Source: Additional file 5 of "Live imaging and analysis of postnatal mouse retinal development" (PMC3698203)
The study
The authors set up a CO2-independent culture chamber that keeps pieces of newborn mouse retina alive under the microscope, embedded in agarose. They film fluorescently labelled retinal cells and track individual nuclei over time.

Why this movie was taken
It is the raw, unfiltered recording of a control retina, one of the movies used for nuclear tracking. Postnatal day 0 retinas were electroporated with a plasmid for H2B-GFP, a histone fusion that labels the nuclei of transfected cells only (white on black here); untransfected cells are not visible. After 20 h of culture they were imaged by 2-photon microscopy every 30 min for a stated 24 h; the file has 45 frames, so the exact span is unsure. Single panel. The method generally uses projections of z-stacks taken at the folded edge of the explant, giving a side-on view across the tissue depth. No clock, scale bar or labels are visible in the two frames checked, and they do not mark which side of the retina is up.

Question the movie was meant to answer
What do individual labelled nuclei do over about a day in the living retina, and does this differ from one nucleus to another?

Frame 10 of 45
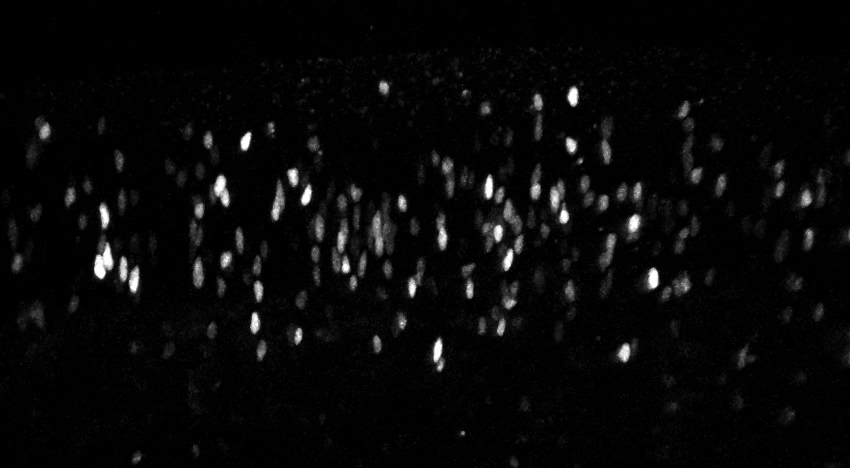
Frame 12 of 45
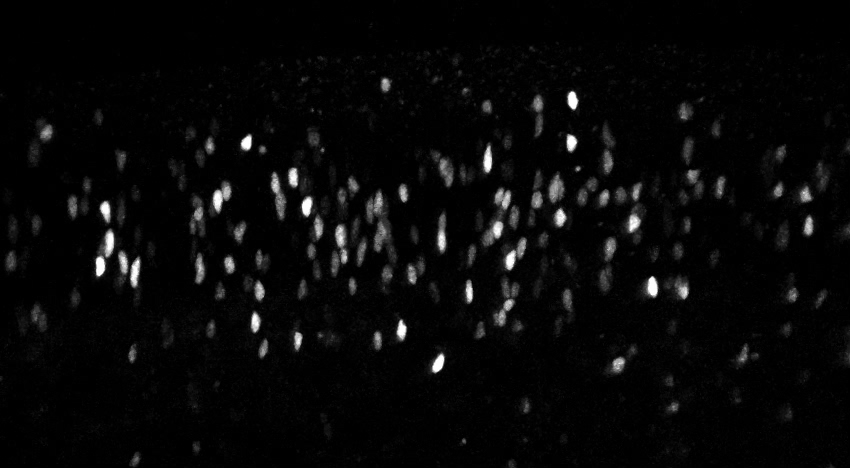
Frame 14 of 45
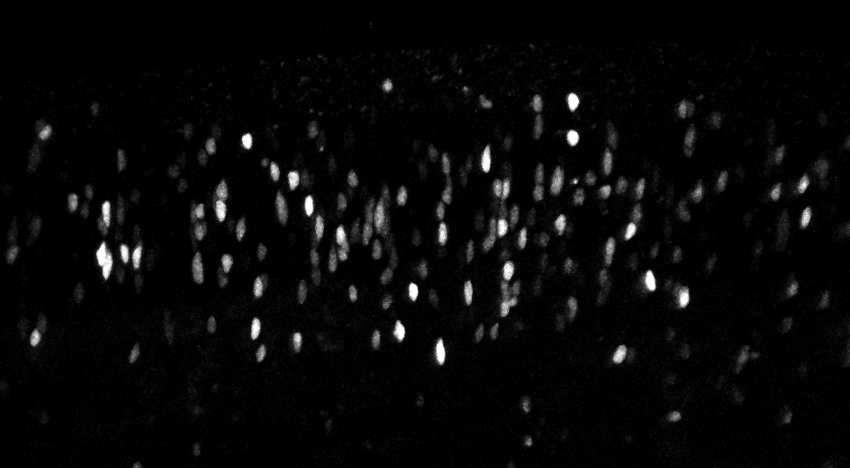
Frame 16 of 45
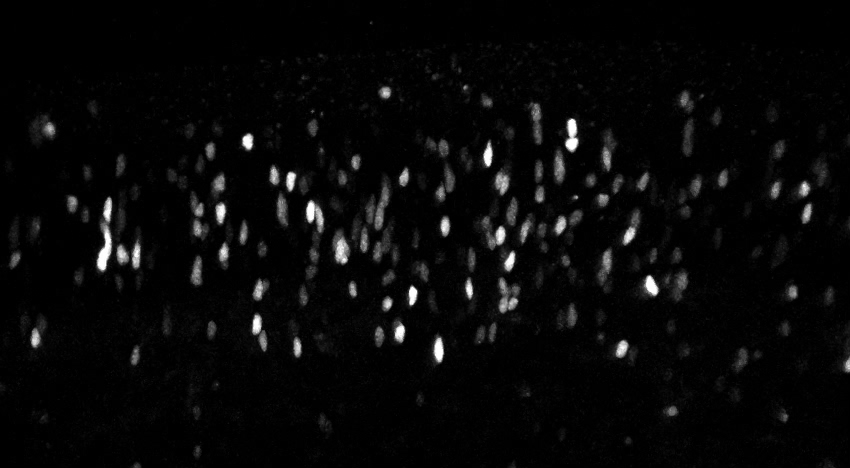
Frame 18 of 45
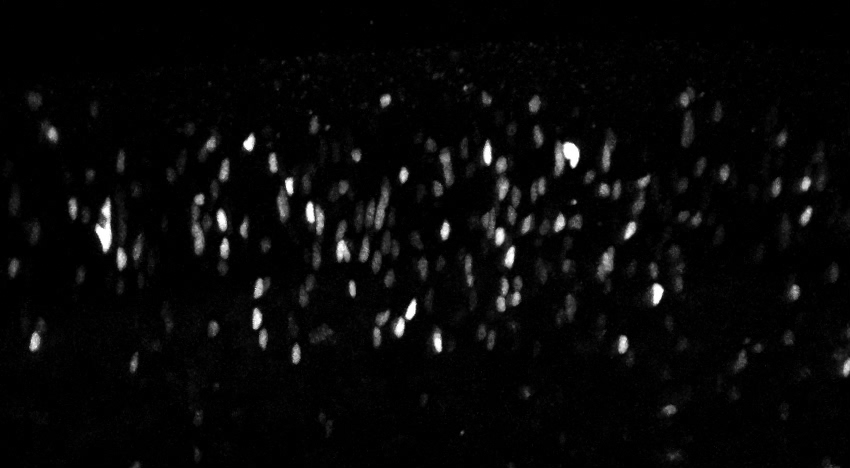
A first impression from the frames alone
One mother nucleus approaches mitosis slowly, with a stall of several hours just below the surface. Read across the sheets, the climber whose identity was left open at frames 20-24 (G2 progenitor or young rod) appears to be the bright mother that divides at frame 38. It climbs intermittently from about frame 9, narrows as it passes the brightest pair at 20-24, holds almost the same depth from 24 to 31 (about 3.5 h), resumes at 32 and divides at 38. That is far longer than the run of about two hours before the frame 29 division. If the track holds, the nucleus starts its apical approach well before a short G2 run, or waits in G2 below the surface. Not every slow or paused climber is then a neuron. The movement is seen; the cell-cycle reading is inference.

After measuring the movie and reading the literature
A nucleus pauses for hours before dividing
In living newborn mouse retina, one of seven tracked nuclei stayed at almost the same depth for about three and a half hours on its way up, then rose again and divided, so a paused climb does not by itself show that a cell has stopped dividing.

The key test for the cell-cycle part, a reporter of S or G2 phase, does not exist in these movies. What can be tested is the track.

Progenitor nuclei in the retina rise to the apical surface to divide. The first reader saw one that took its time, and asked whether a paused climber can still be a cell about to divide. In this case it can. The nucleus leaves the crowded band at about frame 15-16, squeezes past the brightest pair at frames 17-22, and reaches a depth of about 115 px at frame 24. Over frames 24-31 it moves a net 2.6 px, then rises 60 px in 3.5 h, rounds up at frame 37, is a mitotic figure at frame 38 and two daughters at frame 39. Global drift is 0.7 px or less, and the heat-map copy keeps it distinct beside the saturated pair.

Two parts need correcting. The start at frame 9 cannot be held: the recording breaks between frames 9 and 10 and, less, between 23 and 24, and the nucleus overlaps another until about frame 15. The stall is about two and a half nuclear lengths beneath the division site, not just below the surface, and its onset falls at the second break.

The long flat stall is 1 of 4 tracked mothers here and 1 of 7 with Additional file 4. Of the others here, one takes about 2.5 h, one hovers for about 2 h and again for 1 h, and one creeps for about 5.5 h. In Additional file 4 one does not stop, one pauses for an hour or less and one lingers at mid-depth for 8 h before a 2 h run. Standing still is itself ordinary: 41% of 3.5 h windows among nine linked nuclei move 5 px or less.

The phase during the stall is untested. Signal rises by about 40% while reference nuclei stay flat, but two other mothers also brighten while climbing, so this does not mark the stall. The simplest account (inference, about 65%) is irregular waiting followed by a directed final run, as in zebrafish and mouse retina. Pauses on the way to mitosis are already quantified in embryonic mouse brain, in runs averaging about 3 h.

The source paper already plots this kind of behaviour: a marked mitotic trace in Figure 4 has a plateau of about 4.5 h before its last climb, and the red nucleus of Figure S2 lingers. The text read does not comment. What remains is a caution: a slow or paused climb alone does not identify a young neuron.

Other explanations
1. Wait in G2 below the surface (about 15-20%). For: it divides afterwards and is already far up. Against: nothing marks G2, signal is still rising, and stall plus climb (about 7 h) would be a long G2. Untested, not excluded.
2. Obstruction by neighbours as the sole cause (about 10%). For: it slows after squeezing past the bright pair. Against: during the stall the pair is below it and no labelled nucleus blocks the way; unlabelled cells are invisible. Untested.
3. Identity swap (under 5% for f22-38, about 15% for f16-21, about 40% before f15). For: a dim second nucleus emerges beside the pair at f22. Against: the bright body is continuous in the heat map and the dim one stays beside the pair.
4. Drift or splice artefact (under 5% for the stall; does affect its onset). Against: drift 0.7 px or less and no break within f24-38.
5. Phototoxic or culture slowing: not excluded for one cell; M4 climbs fast in f24-28, against a general block.

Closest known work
Nearest: PMC11659106 (passages opened). Mouse telencephalon E11-E13. Same: apically moving pre-mitotic nuclei slow or stop before the surface, 0.7 and 1.0 times per run at E12 and E13, run times 155 and 181 min, linked to crowding. Differs: brain; M1 takes about 7 h from the start of the stall. Left as new: one example of a longer halt in P0 retina.
PMC6139133 (passages opened): P0 mouse retina slices with Fucci; late S/G2 nuclei make directed apical runs. Same tissue and age; no multi-hour stall in the passages read.
PMC2791877 (passages opened): zebrafish retina; directed G2 runs of 14 ± 8 min from a range of depths, otherwise stochastic. Explains a hover then a run, on a faster clock.
PMC7538155 (abstract only): crowding and diffusion of nuclei in zebrafish retina.
PMC4999518 (abstract only): arrest during apical migration after NDE1 knockdown; a perturbation.

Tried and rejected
- Automatic tracking through f17-21: merges with the saturated pair; eye positions and the heat-map copy used.
- Climb start at f9: rejected (discontinuity, overlapped clump).
- Drift as the cause of the stall: rejected.
- The stall as unusual in itself: rejected; 41% of 7-frame windows of linked nuclei are as still.
- Signal rise as proof of S phase: rejected; M2 and M3 rise while climbing.
- Matching M1 to the purple Fig 4 trace: rejected (earlier apical peak, unclear scale).
- Automatic linking as a population null: only 9 nuclei survived; used as a rough check.
- Additional file 6 as a replicate: same recording.
- Conversion to micrometres: no reliable scale found.

